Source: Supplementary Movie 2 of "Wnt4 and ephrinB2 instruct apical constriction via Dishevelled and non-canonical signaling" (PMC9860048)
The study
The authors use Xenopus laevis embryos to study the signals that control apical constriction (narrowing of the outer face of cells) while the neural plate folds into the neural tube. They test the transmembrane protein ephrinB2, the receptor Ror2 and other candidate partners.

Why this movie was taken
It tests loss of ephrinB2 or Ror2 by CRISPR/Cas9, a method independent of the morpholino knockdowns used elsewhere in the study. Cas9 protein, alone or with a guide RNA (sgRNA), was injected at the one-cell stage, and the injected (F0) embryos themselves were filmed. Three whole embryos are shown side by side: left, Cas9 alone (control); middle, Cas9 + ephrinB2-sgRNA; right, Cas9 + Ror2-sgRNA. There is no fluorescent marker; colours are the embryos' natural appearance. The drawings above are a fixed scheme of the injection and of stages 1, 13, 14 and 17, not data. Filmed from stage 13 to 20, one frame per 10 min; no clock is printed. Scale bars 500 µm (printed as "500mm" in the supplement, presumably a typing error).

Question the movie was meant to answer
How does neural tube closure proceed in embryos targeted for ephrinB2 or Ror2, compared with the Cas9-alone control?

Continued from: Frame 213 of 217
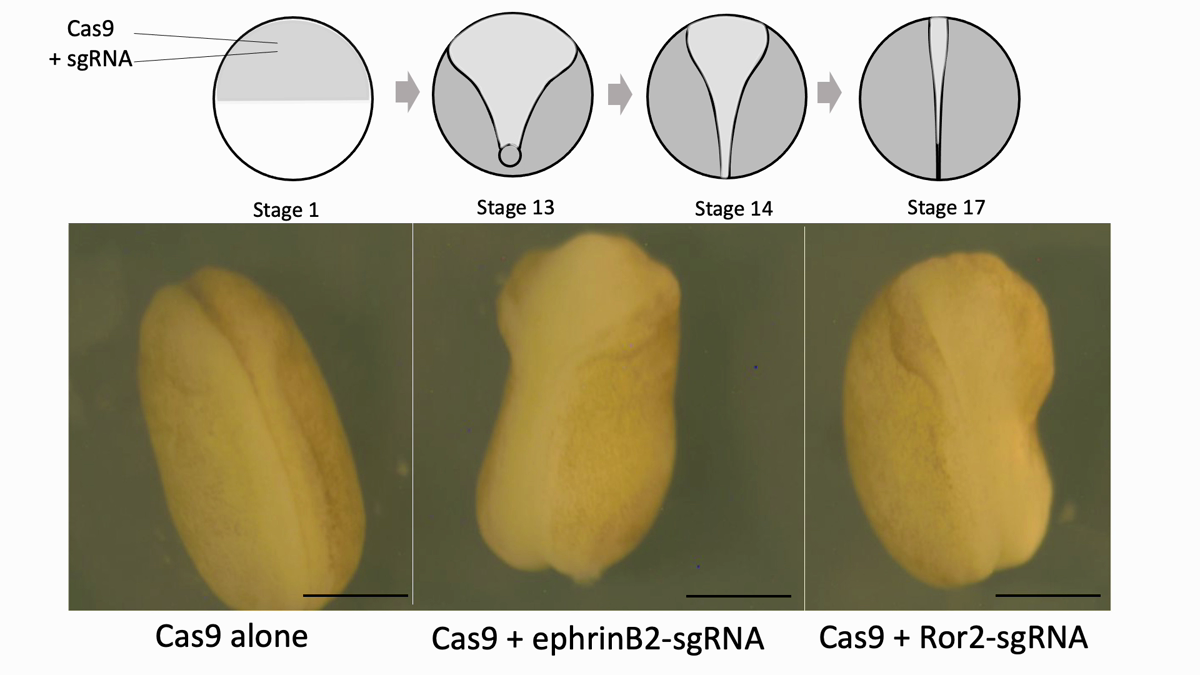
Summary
The neural plate becomes a tube as cells intercalate to narrow and lengthen it, apical constriction wedges cells to bend the sheet, and epidermis moves medially as the folds meet. All three embryos began with open plates (frame 1). By frames 57–117 they had elongated, and both targeted plates had narrowed at the trunk while staying broad at the head. The control gathered anterior pigment from about frame 117, deepened its midline groove by 148, drew its folds together by 178, and hid the last pit by 208. The ephrinB2-targeted plate stayed pale and largely flat, gaining only a border crease that sharpened between frames 148 and 178. The Ror2-targeted embryo formed a border fold by 117, but its folds never met.

The file repeats each picture four or five times: 217 frames hold 50 different pictures. At 10 min per picture, frames 117, 178 and 213 fall at about 4.5, 6.8 and 8.2 h, close to the roughly 7 h usual for stages 13–20 near 22 °C.

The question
The movie answers partly. Closure is clearly different: the control brings its folds together along the dorsal seam, whereas both targeted embryos still have exposed plates at the end (frames 178 and 213). Both kept elongating and shaping their plate borders (frames 57–213), so simple arrest is unlikely. The ephrinB2-targeted plate shows the least bending; the Ror2-targeted embryo raises a fold but stays wide at the head.

The movie does not show whether apical constriction itself failed, because cell outlines are not visible. Slow closure, incomplete editing or off-target effects also remain possible. There is one embryo per condition, viewed at different tilts, with no rescue or genotype.

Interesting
The ephrinB2-targeted plate kept converging without folding: its waist narrowed from about 0.47 mm (frame 87) to 0.31 mm (frame 148), though some of this may be roll. In Xenopus lacking Shroom3, convergence likewise continues, and for longer, when constriction is blocked, and this probably limits posterior defects (PMC9340557). Here the trunk also stayed open, so convergence may be incomplete too. I am fairly sure of the narrowing, less of its cause. Measure cell intercalation and apical area together with a membrane marker.

A pale posterior plug appeared in all three embryos, control included (frame 87). It was largest and two-lobed in the ephrinB2-targeted embryo, where it persisted, and it vanished in the Ror2-targeted embryo by frame 208 without closure following. A plug therefore cannot explain the open folds in the Ror2 embryo; in the ephrinB2 embryo poor blastopore closure might contribute. Score plugs in many genotyped embryos, or target only neural blastomeres.

Both targeted embryos lengthened from about 1.2 to 1.6 mm without closing; the control reached at least 1.7 mm, its posterior end leaving the view. For Ror2, linked to convergent extension, this is less surprising than it seems: in mesoderm explants excess Wnt5a, another part of that pathway, blocks narrowing rather than elongation (PMC4932719). Residual protein could also explain it, so protein levels should be measured.

Pigmented creases formed at plate borders in both targeted embryos. Border hinges may use other signals, contain unedited cells, or buckle between plate and epidermis; I cannot choose. In other embryos the epidermis follows the plate rather than pushing it (PMC9340557). Image actomyosin and apical area there, genotype the crease, and cut the adjacent epidermis.

